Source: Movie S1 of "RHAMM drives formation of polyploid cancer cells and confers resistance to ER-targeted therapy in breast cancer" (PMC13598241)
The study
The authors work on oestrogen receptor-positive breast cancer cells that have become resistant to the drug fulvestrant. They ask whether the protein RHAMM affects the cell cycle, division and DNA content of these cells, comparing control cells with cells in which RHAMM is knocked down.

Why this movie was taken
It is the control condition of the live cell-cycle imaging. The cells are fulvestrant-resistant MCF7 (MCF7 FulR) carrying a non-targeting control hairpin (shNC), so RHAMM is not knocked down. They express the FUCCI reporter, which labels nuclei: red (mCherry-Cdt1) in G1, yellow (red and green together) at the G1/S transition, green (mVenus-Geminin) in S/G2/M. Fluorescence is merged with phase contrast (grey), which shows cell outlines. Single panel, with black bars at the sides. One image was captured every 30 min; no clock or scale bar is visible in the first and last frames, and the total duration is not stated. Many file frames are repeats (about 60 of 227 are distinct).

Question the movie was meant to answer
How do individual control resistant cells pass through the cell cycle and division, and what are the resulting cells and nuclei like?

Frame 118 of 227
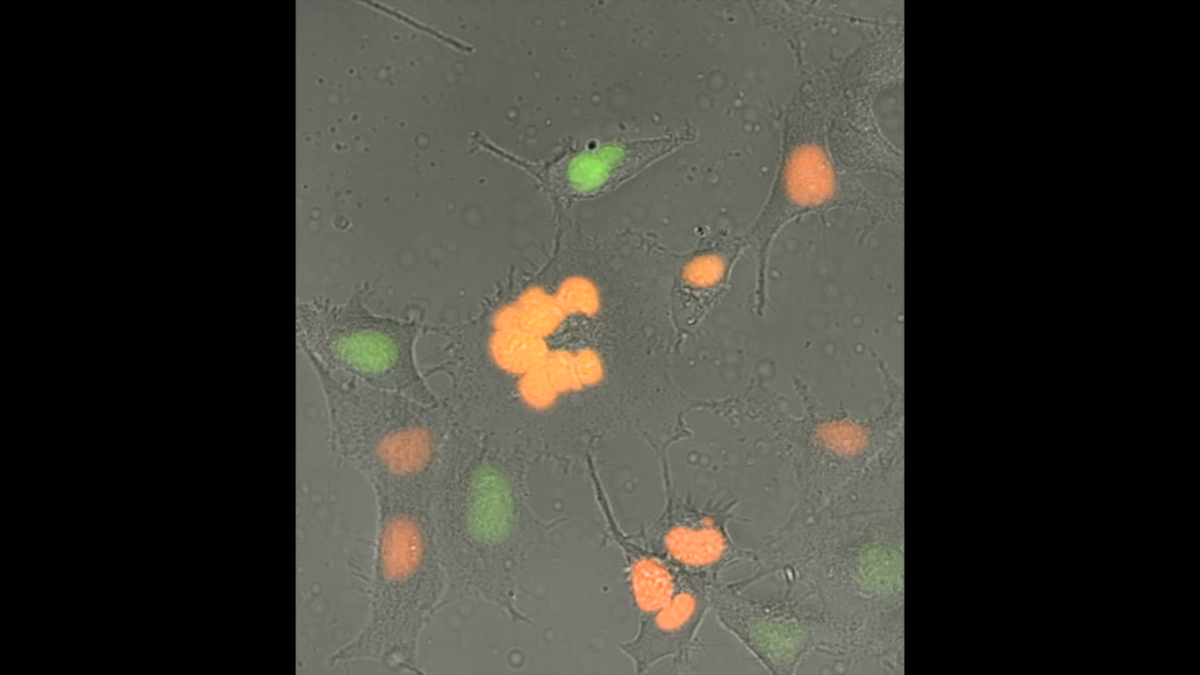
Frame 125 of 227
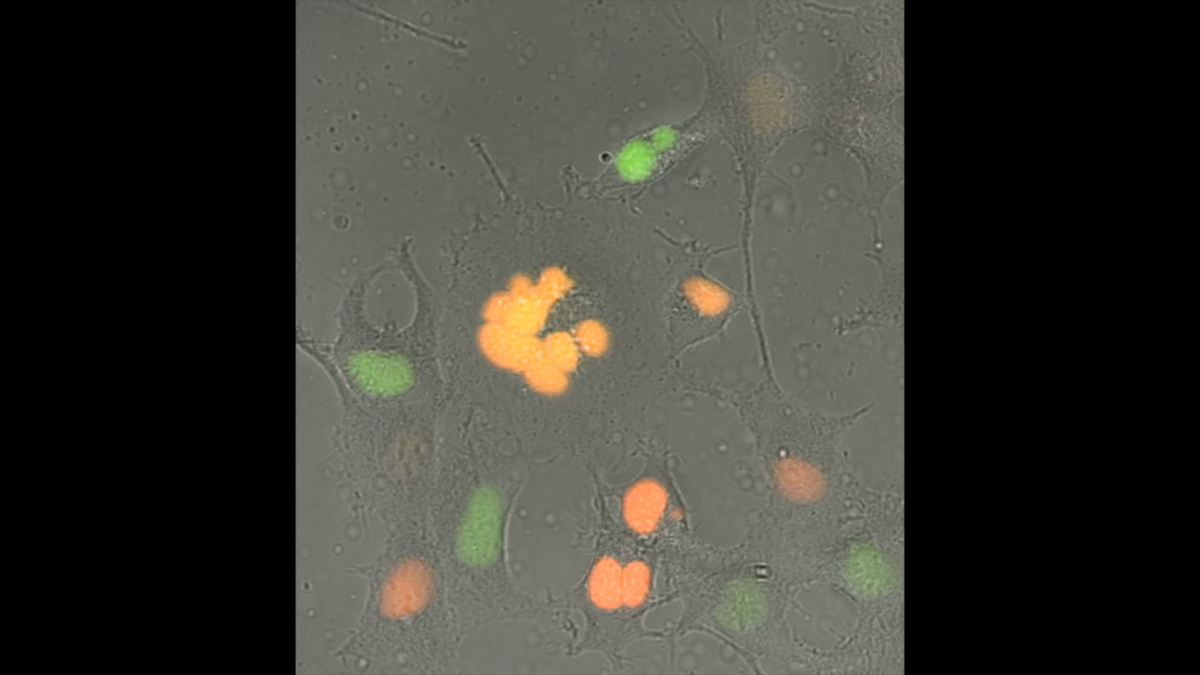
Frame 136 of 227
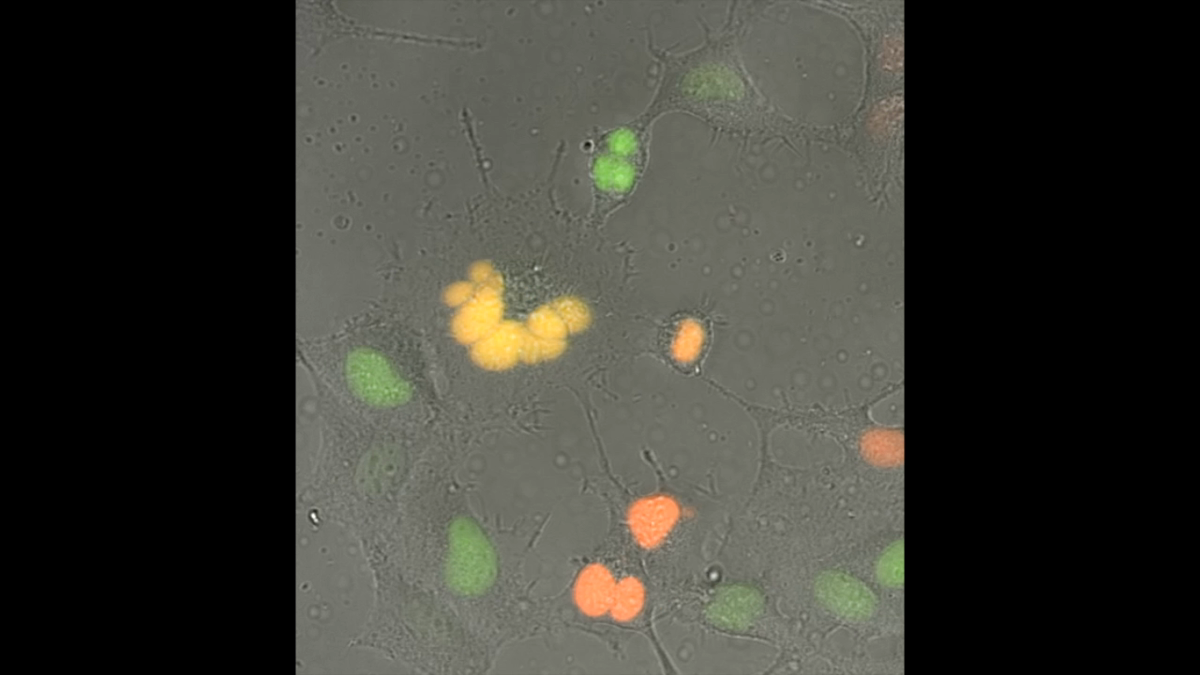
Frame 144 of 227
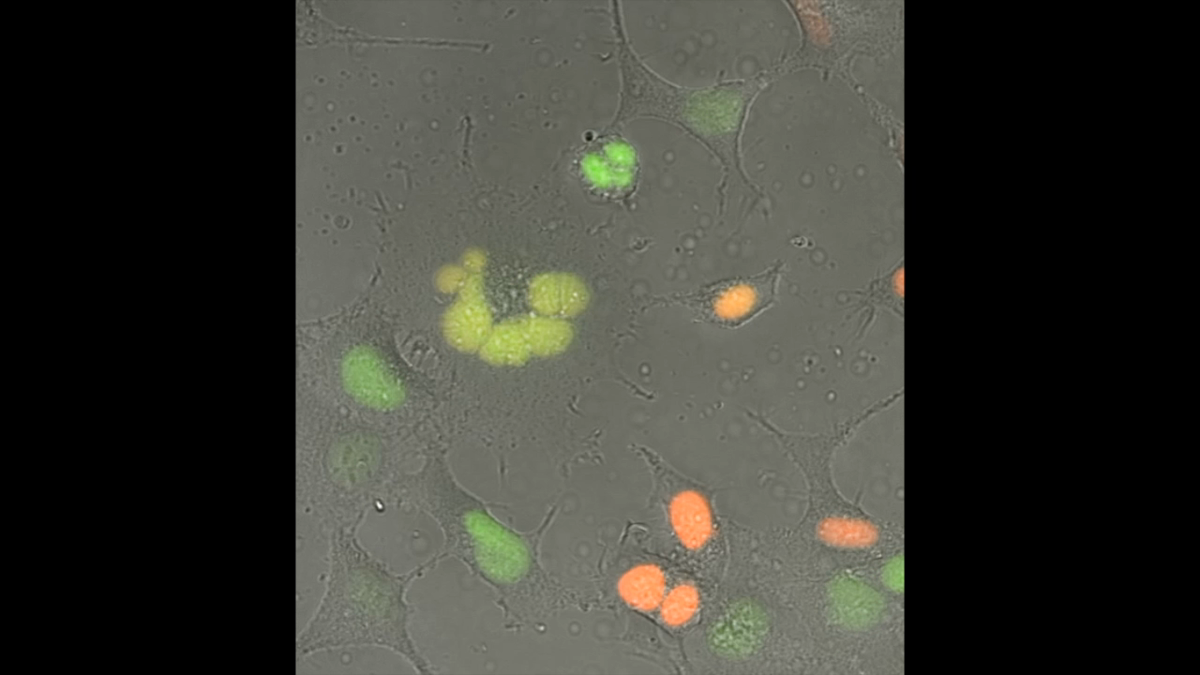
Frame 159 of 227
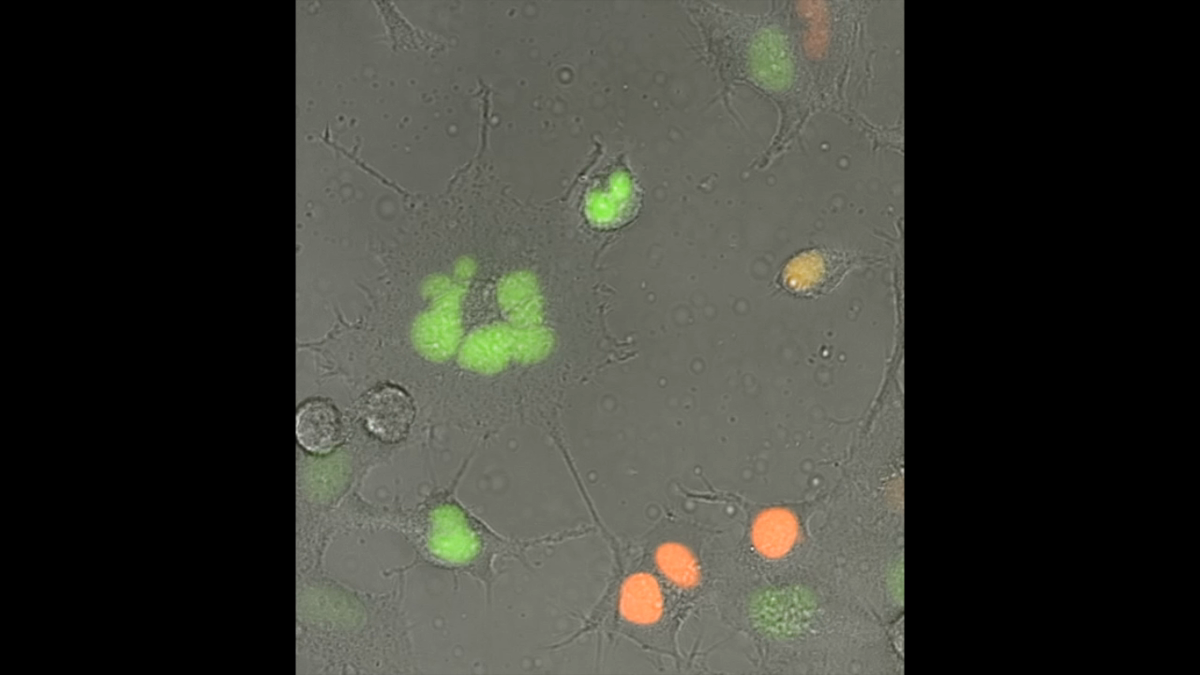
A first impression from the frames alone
After abnormal mitosis, Geminin rises hours before Cdt1 is cleared; in ordinary cells Cdt1 goes first. Seen: several mononucleate cells lose Cdt1 within about an hour and are almost unlabelled before Geminin builds up (frames 80-88, 118-129, 129-136). The three products of abnormal mitosis instead stay double-positive for hours: merged cell from frame 118 to about 150, small daughter from 118 to about 166, micronucleated daughter from about 185 to the end. A Cdt1-positive neighbour of the blebbing cell cleared quickly, so strong Cdt1 does not always mean slow clearance. The binucleate or bilobed pair at the start also cleared fast (frames 7-20), so two nuclei alone are not enough. Inference: APC/C-Cdh1 switches off well before the Cdt1 ligase becomes active, a split of two events that normally lie close together, perhaps through p21/p27 or stalled origin firing. Caution: the loss of Cdt1 through all of S/G2/M suggests a Skp2-dependent Cdt1(30/120) reporter. If so, Cdt1 loss reports CDK/SCF-Skp2 activity, and calling it replication-coupled, as the notes did, is not secure.

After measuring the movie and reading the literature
Three odd-division cells stay red-and-green unusually long
Three cells from merged or three-way divisions kept red for about 4 to 7 hours or more after turning green, longer than any of nine other cells whose colour change was fully seen, but the cause is untested and the claimed reversal of order is true only of some ordinary cells in this movie.

Limits first. The cause cannot be tested here: there is no PCNA, EdU, CDK or p21 readout, the merge is clipped in red, and no other opened movie has a complete passage of multipolar progeny. Main Fig. 3 was not available.

The reader claimed a reversed order and a long double-positive state. The long state is real in the three cells named. The reversal is only partly right.

The film holds 60 distinct images. Red and green separate cleanly on two colour axes, with a small leak of clipped red into green. I used one rule throughout: the time from Geminin reaching 8 units to Cdt1 falling to half its displayed peak.

The merged cell takes about 4.4 h, the small daughter about 7.4 h, and the micronucleated sister at least 6.5 h when the film ends. The two daughters come from one visible tripolar division. So the count is three of three products that were followed, but from two division events; a fourth, the binucleate sister, shrank and was excluded.

Among other cells whose transition was fully seen, none of nine reaches 4.4 h; the range is about -2 to +2.6 h. Three further cells in Movies S3 and S4 were already green at first measurement and could be longer than the values seen.

On order, four of six ordinary cells in this movie do lose most Cdt1 before Geminin reaches threshold, as the reader said. Yet Geminin is faint in them and already rising as Cdt1 falls, so the blank interval owes much to brightness. In the other movies, six of six cells are green before Cdt1 is halved, including mononucleate cells, and the authors' Fig. S4L shows a short green-first overlap. Green-first is therefore not a mark of abnormal mitosis.

This fits the reporter. It is FastFUCCI with Cdt1(30/120), known to depend on SCF-Skp2, and published work puts APC/C-Cdh1 inactivation near S onset and SCF-Skp2 action on CDT1 at mid-S. The reader's caution against a replication-coupled reading was right.

Why three cells linger is open. Strong red alone is not enough in one case: an equally clipped ordinary nucleus cleared fast. A lobed nucleus is not enough either: the S3 rosette cleared in about 1.5 h. Reporter level above the clip and ordinary variation remain live rivals. The p21/p27 idea is untested, and the paper argues for low p21.

The nearest opened paper tracked new tetraploids with the same plasmid and found defective S entry. What is left as new is a timed lag in three cells.

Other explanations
1) Reporter level and display clipping, about 30%. For: all three long cells are red-saturated; dim Geminin in ordinary cells delays threshold crossing. Against: O3 was equally clipped (saturated fraction 0.8-0.9) and fast, one cell only; long cells reach Geminin 30-47 while Cdt1 is still high, far above the leak. True level above the ceiling is unknown.
2) Ordinary variation, about 30%. For: S3 mononucleate 2.6 h, S3 large at least 2.8 h, S4 small neighbour already Geminin 29 with Cdt1 86 at the first image. Against: 0 of 9 fully seen cells reach 4.4 h.
3) Polyploidy or lobed nucleus alone, about 5%. Against: small daughter has one small nucleus; S3 rosette clears in about 1.5 h. The S4 PCC is left-censored, so not decisive.
4) p21/p27 restraint: untested; the paper reports lower p21 in RHAMM-high cells, which does not favour it.
5) Repeated frames, drift, merge errors: distinct images and local background were used, and the tripolar lineage was followed by eye.

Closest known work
Nearest opened: PMC8986533 (passages): newly tetraploid cells, tracked with the SAME FastFUCCI plasmid, enter S with too few replication factors; G1 only slightly longer; early/late S ratio altered and restored by G1 lengthening. Same: abnormal S entry after genome doubling. Left as new: only a measured Geminin-to-Cdt1 lag of 4.4 h or more in three merged or tripolar-division products.
PMC7614657 (passages opened): about 30 min CDT1 overlap with fired origins, APC/C-Cdh1 off near S onset, SCF-Skp2 from mid-S. Same order; differs in using full-length CDT1 and other reporters, with no abnormal mitosis.
PMC7473519 (passages opened): CRL4-Cdt2 first, SCF-Skp2 later; Geminin from early S. No polyploid cells.
PMC5177773 (abstract opening only, a check, not opened): FUCCI time-lapse of polyploid giant cancer cells; it may contain related data.

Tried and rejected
First hand-marked measurements used wrongly scaled coordinates (O1-O5 and P entries) and are replaced by a check. My first draft used looser onset rules for ordinary cells than for long ones and counted O1 and track 1 as two cells; with one rule, 4 of 6 ordinary main-movie cells are red-first, which is now stated. Raw hue was rejected because of clipping. The shrinking binucleate sister was excluded. Tracks with gaps or identity swaps (e.g. main 3, 7, 10, 16) and unverified S3 automatic tracks are not counted. Fig. 3 could not be opened.

